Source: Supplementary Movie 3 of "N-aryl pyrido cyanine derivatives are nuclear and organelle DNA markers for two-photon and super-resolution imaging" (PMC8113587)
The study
The authors synthesise a family of small fluorescent dyes intended to mark DNA in living cells without ultraviolet excitation, and test them in solution, in cultured mammalian cells and in Arabidopsis leaf and root tissue, using several kinds of light microscopy.

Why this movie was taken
It is part of the tests of one dye, PC1, in living plant tissue, here the root and root hairs. Wild-type (Col-0) Arabidopsis thaliana seedlings were grown between a cover glass and agar medium, and the root was stained with 1 µM PC1. PC1 (red in the frames) is meant to report DNA; it was excited at 488 nm and collected through a 525/50 band-pass filter. Fluorescence images are maximum projections of 20 planes, 4.3 µm apart. Two panels show the same field: in the frames, the left is bright-field combined with PC1 and the right is PC1 alone (the supplement's description puts the combined image on the right). One frame every 5 min; printed clock 0 to 995 min. Scale bar 100 µm.

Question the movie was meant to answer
How do a living root and its root hairs behave over many hours with the dye, and where, if anywhere, does the dye signal appear?

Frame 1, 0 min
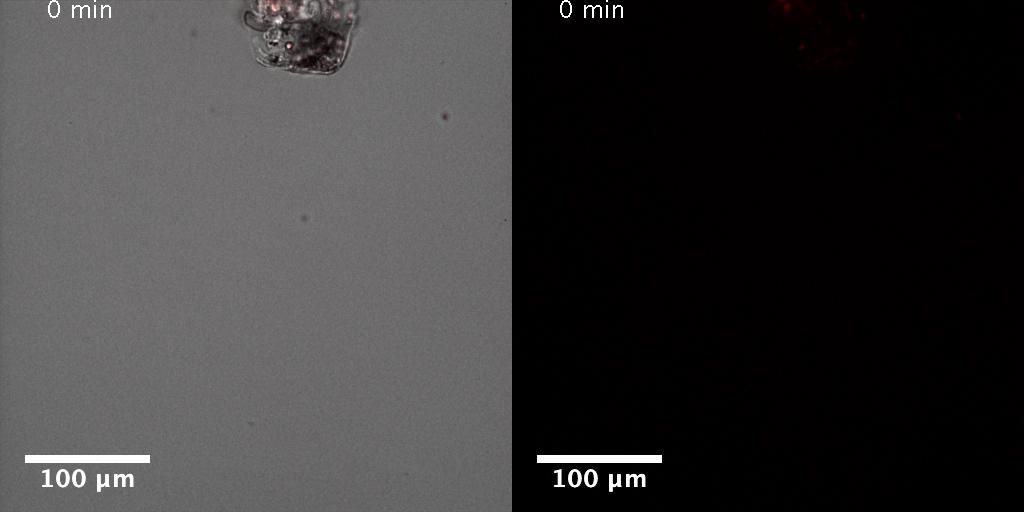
The Arabidopsis root tip is just entering the field, with empty medium ahead. About 60 µm of it is in view, and most of that is a dark, blunt mass roughly 85 µm wide. This is probably loosened old root-cap material carried in front, because a boundary separates it from small, pale, intact-looking cap cells that only just reach into view behind it. The cap shields the meristem and senses gravity. In Arabidopsis roots generally, the meristem behind the cap makes cells, which then take up water and lengthen in the elongation zone, pushing the tip forward. Further back, some epidermal cells grow root hairs, tubes that extend only at their tips by targeted secretion of membrane and wall material, while the nucleus follows the advancing tip. None of those zones, and no hairs, are in view yet.

A rounded cell bulges from one flank of the dark mass, which fits outer cap cells loosening, though one frame cannot show shedding. PC1 signal is weak and confined to a few spots and hazy patches, with no clear array of nuclei. Those spots could be nuclei of dye-permeable or dying cap cells, but dye trapped in other compartments or autofluorescence would look similar. The experiment asks whether the root keeps growing in dye, and whether PC1 reaches nuclei in living cells and moving hairs.

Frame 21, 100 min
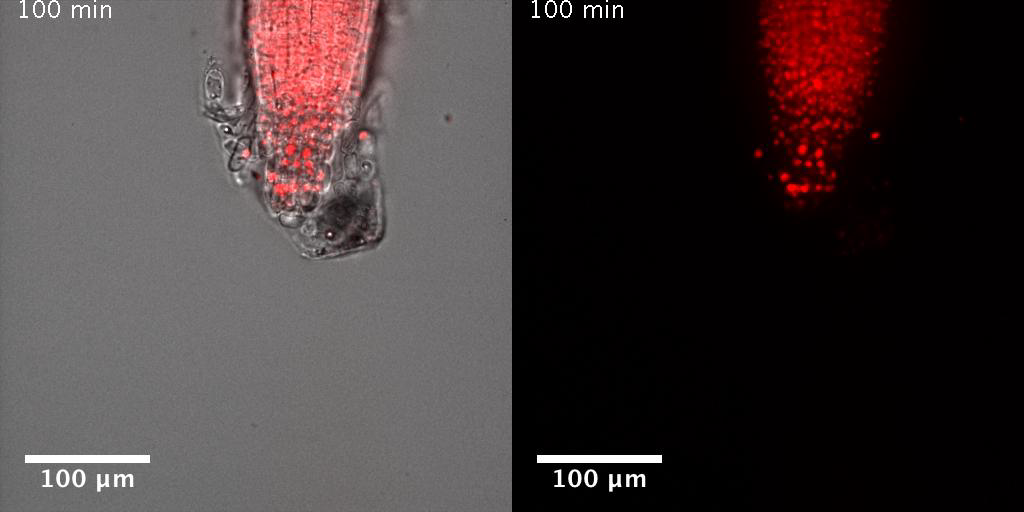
The root keeps growing in PC1. It pushes its front about 150 µm into the medium in 100 min, slowing gradually from roughly 2 to 1.2 µm/min. The driving elongation zone is probably still out of view, since the tissue entering is the cap and the densely packed small cells of the meristem. The cause of the slowing is unclear: light, dye or mechanical resistance could contribute.

The tapered living tip now shows clearly behind the dark old cap piece. The root carries this piece forward and it slips to one side, while loose cap cells flank the tip.

PC1 now marks compact spots, about one per cell and ordered in rows in the cap, which fits nuclei. They crowd together in the meristem, where overlapping planes blur them. Most of the brightening comes from stained tissue entering view, so it need not mean dye uptake. The old cap piece stays almost unlabelled, perhaps because its cells have lost their DNA. No hairs are visible yet.

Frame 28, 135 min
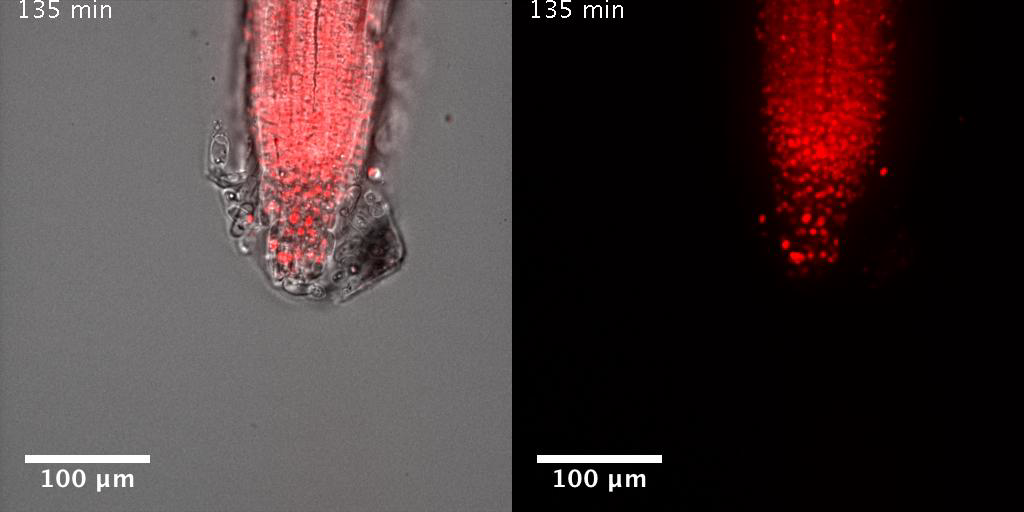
The root speeds up again in PC1. Its tip advances about 55 µm in 35 min, rising from roughly 1.2 to 1.8 µm/min, so the slowing I described earlier was temporary. That recovery argues against lasting, accumulating damage from dye or light. Easing resistance ahead of the tip could contribute, but the frames do not test this.

The tip now draws nearly level with the old cap piece, which is displaced sideways and moves forward less than the root. A PC1-positive spot in the loose material on that flank also lags, while loose cells on the opposite flank keep pace. One side is therefore slipping along the root while the other still clings.

Cap nuclei, as I read the spots, keep their arrangement as they ride forward, which fits stable labelling inside intact tissue. PC1 signal is strongest where small meristem cells crowd together and is more diffuse behind, probably because nuclei are more spread out or lie deeper there. Still no hairs.

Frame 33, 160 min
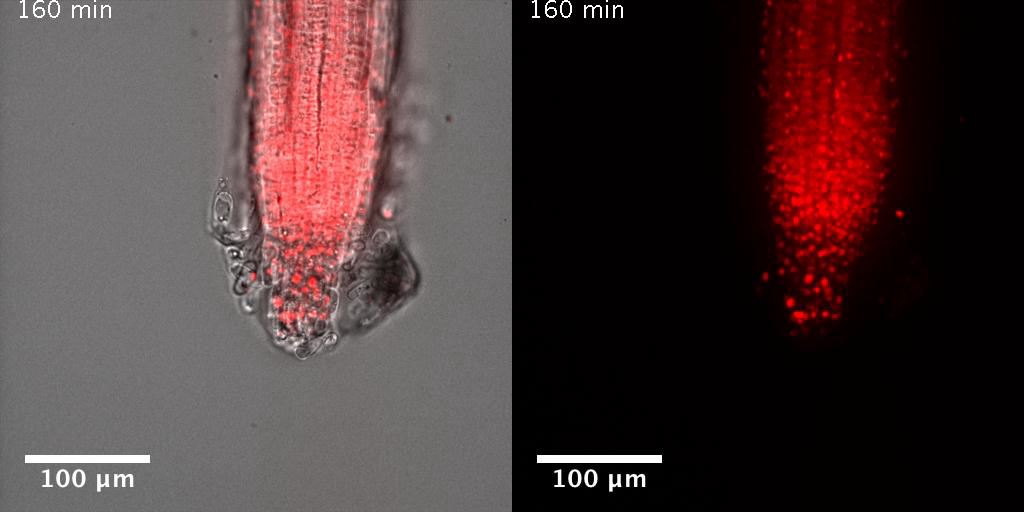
The root grows steadily in PC1: its tip advances about 47 µm in 25 min, or 1.8-1.9 µm/min. That holds the recovered speed, with no sign of a new slowdown. Cap and meristem move together without visibly stretching, as expected if cells elongating further back, still out of view, drive the advance. The tissue entering still has closely spaced cross walls, so it is probably meristem.

The tip has now passed the old cap piece, which moves forward only about 20 µm and is pushed outward, while loose cells on the other flank keep pace. The PC1-positive spot beside the old piece lags, then jumps forward and outward in the last 5 min, suggesting uneven slipping as debris is wedged aside. At the apex, outer cap cells now look rounder and more separate, possibly loosening, though none visibly detaches.

The nuclear-like PC1 spots keep their relative positions and brightness, so labelling appears stable. No hairs yet.

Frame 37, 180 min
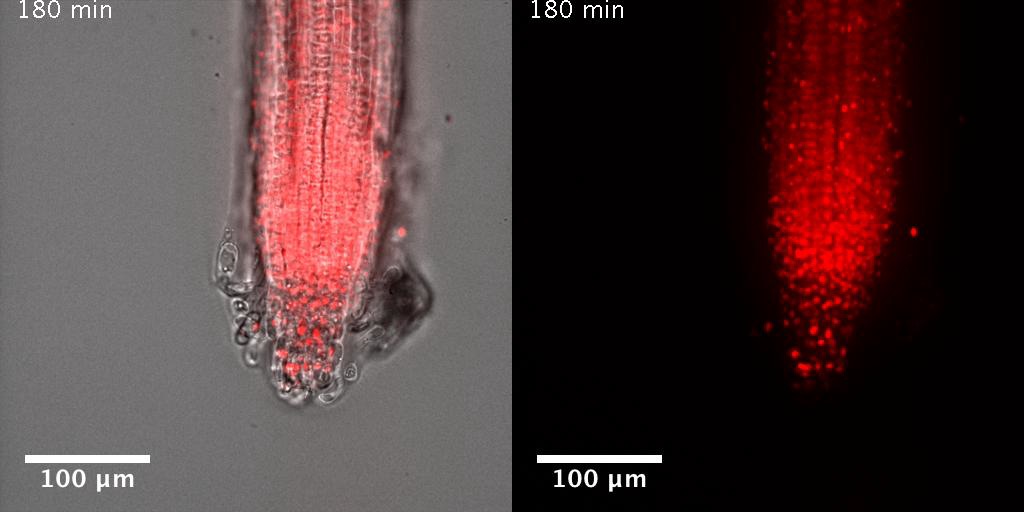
The root keeps elongating in PC1, advancing its tip about 40 µm in 20 min. At roughly 2 µm/min this matches its earliest speed, which further weakens the idea of accumulating damage from dye or light. Cap and meristem spots move as one block, so growth still comes mainly from behind them. More than 300 µm of root is now visible, and the tissue entering shows close cross walls, dimmer haze and more separate spots. It is probably nearing the end of the meristem, where cells enlarge and nuclei spread apart.

The two flanks differ more clearly. Loose cells on one side ride with the root, while the old cap piece is pushed outward and advances only about 15-20 µm. The PC1-positive spot beside it loses forward motion almost completely by the end, so that debris is slipping free of the root. At the apex, a rounded outer cap cell seems to shift onto the flank, possibly an early step in shedding. No hairs yet.

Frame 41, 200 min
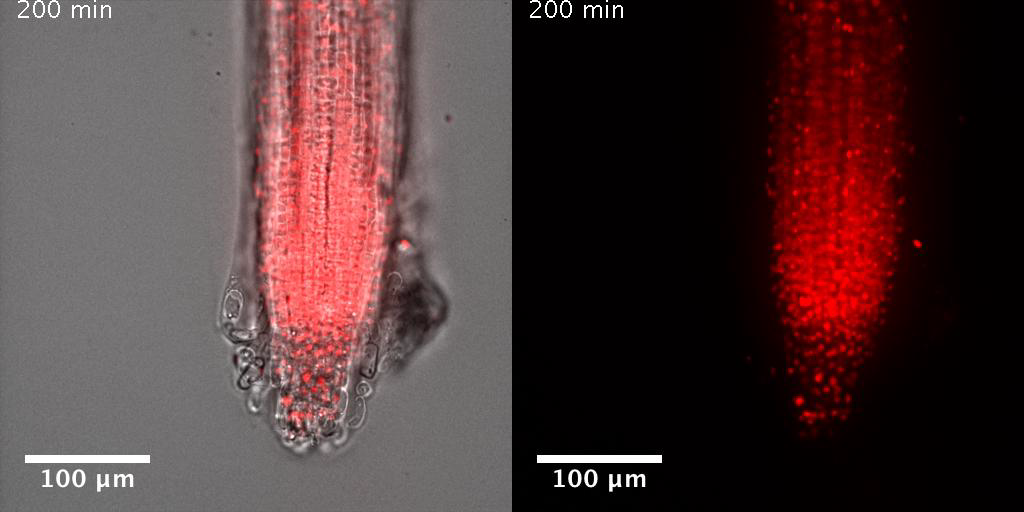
The root grows on at about 1.9 µm/min in PC1, its tip and its rows of nuclear-like spots advancing together by roughly 38 µm in 20 min. More than 350 µm of root is now in view, and spots in the rear tissue are more separate, consistent with enlarging cells, but the driving elongation zone is probably still beyond it.

The clearer change is at the cap. Beside the old cap piece, a rounded and an elongated outer cell advance only about 15-20 µm, so the apex slides past them and leaves them on the flank. This strengthens the case for shedding, though friction with old debris may be pulling them away. In Arabidopsis generally, wall-loosening enzymes help release such cells. The old piece and its PC1-positive spot creep forward only about 10 µm.

Loose cells on the opposite flank still keep pace, but a PC1 spot among them fades steadily. Nuclear breakdown, dye loss or bleaching could explain this.

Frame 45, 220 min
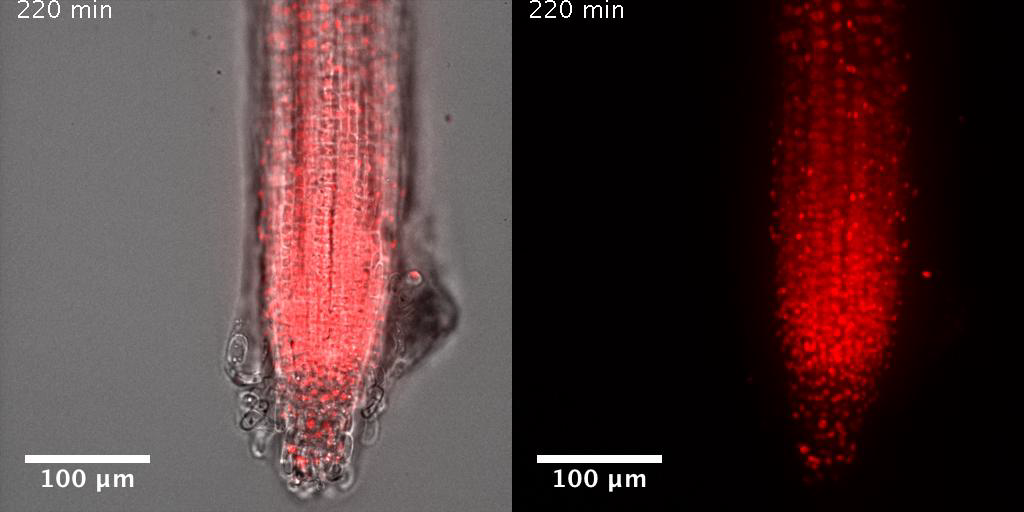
The root keeps elongating in PC1 at about 1.9 µm/min: the apex and its rows of nuclear-like spots advance together by 38-39 µm. About 400 µm of root is now visible, and the cells entering at the rear carry broader, well-separated spots. This fits the end of the meristem, where Arabidopsis cells enlarge and, in other work, copy their DNA without dividing, which enlarges nuclei. Blur from depth could also broaden them, so endoreduplication is only a possibility.

The rounded and elongated outer cap cells lag further, advancing less than half as far as the apex, so they are continuing to separate from the cap. The PC1-positive spot by the old cap piece, which had almost stalled, is carried forward again by about 25 µm, slowing throughout and moving outward late on. That suggests grip and slip against the widening root rather than the steady release I implied earlier. Loose cells on the opposite flank nearly keep pace; the faded spot among them stays dim. No hairs are visible.

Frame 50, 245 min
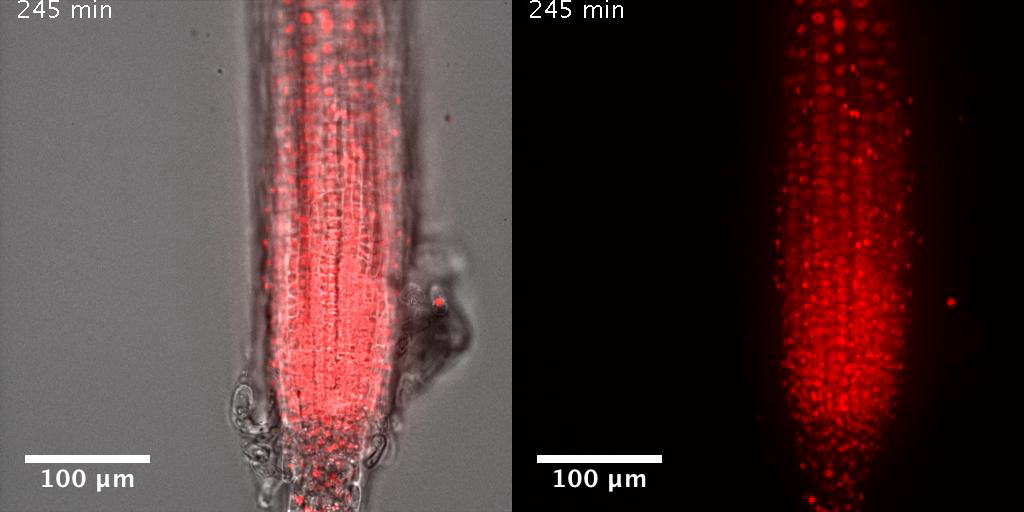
The root is still elongating in PC1, but a little more slowly: cap spots advance about 40 µm in 25 min, roughly 1.6 µm/min. The apex leaves the field by the end. Such a small dip after earlier recoveries is not good evidence of toxicity. Rows of rounder, better-separated PC1 spots now fill the rear tissue. One per cell in continuous files, they fit nuclei in cells beginning to enlarge. Apparent nuclear size still depends on focus. Rear tissue moves at about 1.4-1.5 µm/min, nearly as fast as the cap, so strong elongation is probably further back.

Outer cap cells are coming away one at a time. The pale elongated cell keeps lagging, advancing about 18 µm while the apex gains 40, and a second, darker elongated cell that rides at nearly cap speed slides past it. Neighbouring loose cells therefore differ in how firmly the root still carries them. On the same flank, the spot by the old cap piece creeps forward, jumps about 13 µm between 230 and 235 min, then almost stops advancing while drifting outward. Its rounded cell outline becomes unclear at the jump, perhaps from collapse or tilting, yet the PC1 signal persists. No hairs yet.

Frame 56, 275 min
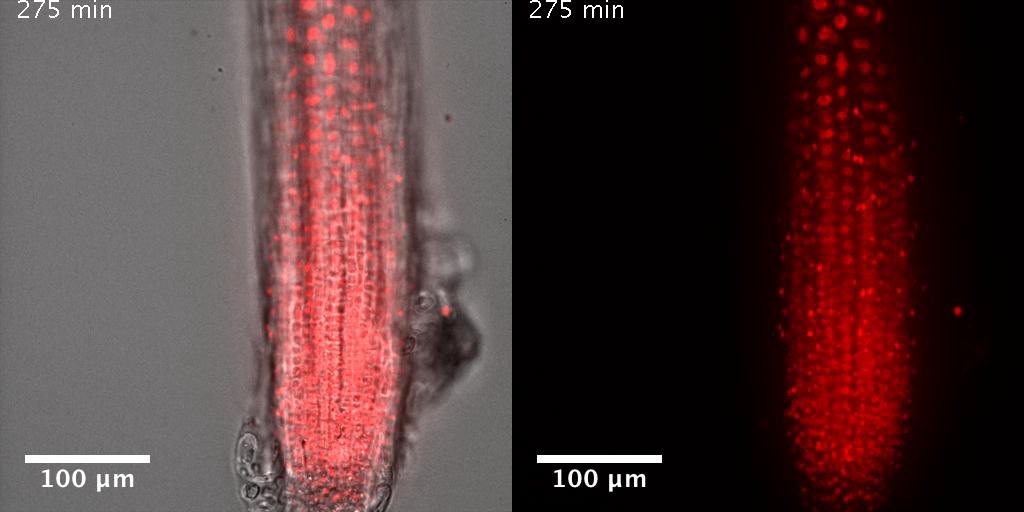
The root keeps elongating in PC1, but more slowly: tissue I can follow advances about 40 µm in 30 min, roughly 1.3 µm/min against 1.6 before. The apex is out of view, so this is the speed of the meristem behind it. Rear and meristem spots keep nearly the same spacing, so most of the push still comes from beyond the field.

The tissue now entering carries clearly larger, brighter, round to oval PC1 spots, widely spaced in files. This strengthens the nuclear reading and fits cells leaving the meristem. Endoreduplication probably contributes to their size, though better focus or less prior light exposure could also make them brighter. Haze over the meristem weakens somewhat, perhaps from bleaching, but separate nuclei persist there.

The spot by the old cap piece creeps only about 7 µm, mostly outward and forward in the first 10 min, then almost stops as the root slides past. Loose cells on the other flank still ride along. No hairs yet.

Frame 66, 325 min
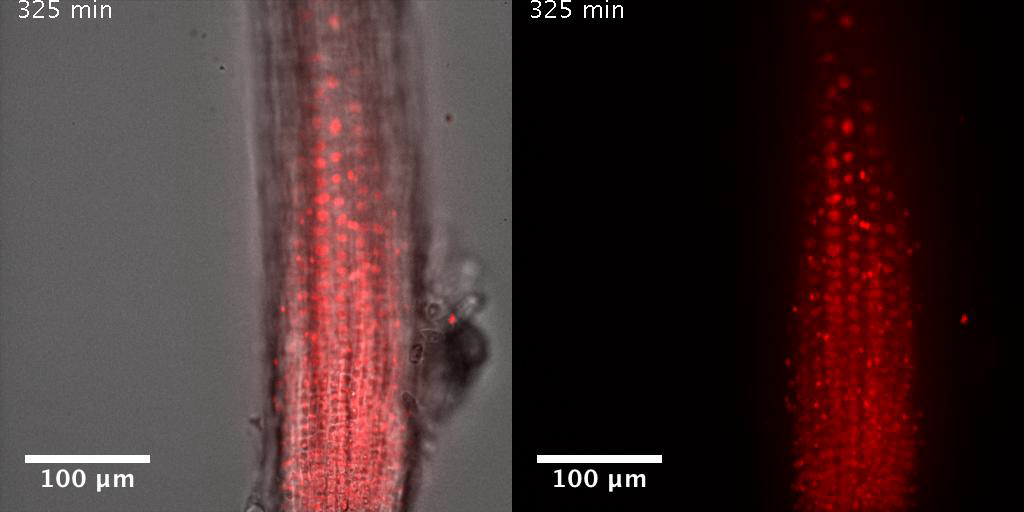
The root keeps growing in PC1 but slows further: nuclei I can follow advance about 50-57 µm in 50 min, roughly 1.0-1.1 µm/min. With the fall from 1.9 µm/min since 220 min, I dismissed a lasting slowdown too soon. Dye, light or resistance could contribute, but none is tested.

Elongation is probably starting within view. Rear PC1-positive nuclei lie about 35-50 µm apart in one file, against about 25 µm just ahead, though nuclei out of focus could be missed. The rear signal is dimmer and confined near the midline, perhaps because of depth or poorer dye entry.

Small, irregular, bright PC1 spots overlie the rounder nuclei near the meristem's rear and ride with the root. They may be condensed nuclei of outer cap cells, which in Arabidopsis die near this boundary, but no death is seen.

Beside the old cap piece, a few small cells stay almost in place as the root slides past, so they have detached. The large loose cells on the other flank still ride forward, out of view. No hairs yet.

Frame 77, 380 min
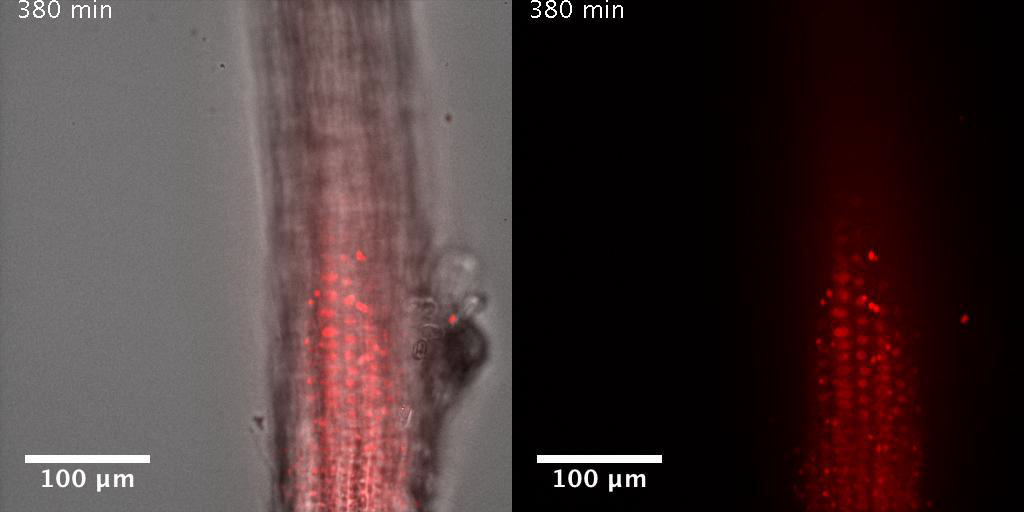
The root keeps growing in PC1, its slowdown has stopped, and its elongation zone is now coming into view. Spots at the front of the visible tissue advance about 70 µm in 55 min, starting near 1.1 µm/min and reaching about 1.45 in the last 10 min. This second recovery again argues against simple cumulative damage. Tissue at the rear does not speed up with them: it moves at only about 0.8 µm/min by the end. The root therefore stretches between the two, and nearly half of the front's speed now comes from cells lengthening within the visible 300 µm or so.

Round nuclei behind the meristem fade as they ride forward: the rearmost are gone by about 350 min, and the large bright one ahead of them is only haze by 380 min. The tissue there also looks blurred in bright field, so these nuclei may be leaving the imaged depth. Bleaching or poorer dye retention in enlarging cells could contribute, so fading does not show DNA loss. A small irregular spot stays bright among them, fitting a different, perhaps condensed, surface nucleus.

Detached cap debris and its PC1 spot stay put as the root slides past. No hairs yet.

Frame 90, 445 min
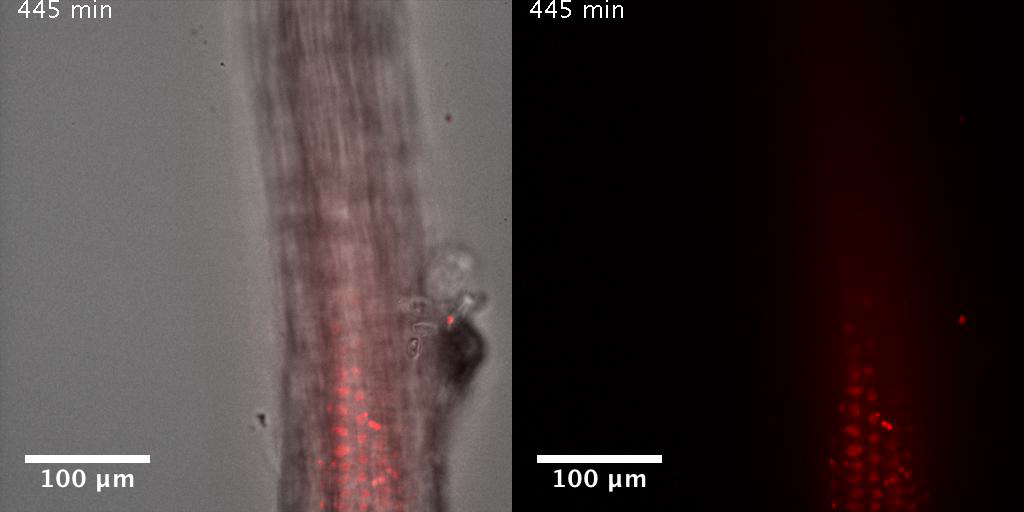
The elongation zone now fills much of the view and drives the root forward. Nuclear-like spots near the meristem's rear ride about 94 µm in 65 min, a steady 1.4-1.5 µm/min, while tissue at the rear of the field covers only about half that and has slowed to about 0.5 µm/min by the end. Roughly two thirds of the front's speed is then produced by cells lengthening within view. This fits the long, continuous walls and few clear cross walls of the tissue behind the spots, which carries almost no labelled nuclei. In other Arabidopsis roots, elongation peaks about 0.35 mm behind the tip (PMC10671601).

The rear limit of labelling moves forward with the tissue. A fixed focal limit would tend to stay in place, so this favours poorer dye entry or retention in older cells over my focus explanation, although a tilting root could also carry the limit forward.

The rearmost irregular spot shrinks and loses over 90% of its signal between about 405 and 425 min, while round nuclei beside it and a second, elongated spot keep theirs. Such a selective, quick loss is hard to explain by bleaching or defocus. It fits a dying lateral root cap cell clearing its nucleus; in Arabidopsis these cells die and are cleared where elongation starts (PMC7615778), but no death marker is present. Detached cap debris stays put, still bearing its PC1 spot. No hairs yet.

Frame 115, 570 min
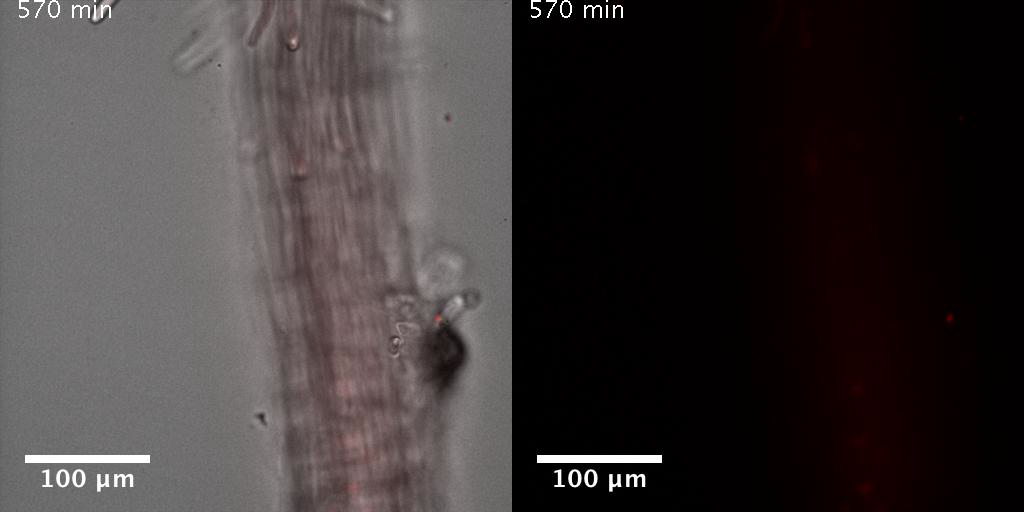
The root has brought the end of its elongation zone and its hair-forming zone into view. Tissue at the rear slows to about 0.2 µm/min while that at the front still moves at about 0.9, so cells at the rear have almost finished lengthening. There the first hair projects from one flank by about 520-530 min, and by 570 several are present. On the epidermis facing us, a rounded bulge and a short dome further forward are probably young hairs seen nearly end-on. This matches Arabidopsis generally, where hairs emerge as epidermal cells stop elongating. The flank hair's tip moves outward about 15 µm from 550 to 570 min, consistent with tip growth.

The front-most PC1 spots slow from about 1.3 to 0.9 µm/min, but successive spots lie further behind the tip and are leaving the growth zone, so this says little about the root's own rate.

A second irregular PC1 spot shrinks from about 450 min and is gone by 485, while round nuclei beside it keep their brightness. Coming after the similar loss further back, it fits cap cells clearing their nuclei one after another, although no death marker is present.

The bright meristem nuclei then ride out of view, leaving a few faint spots. Weak PC1 signal at the young hairs could be nuclei, dense cytoplasm or autofluorescence. Detached cap debris stays beside the root, still bearing its spot.

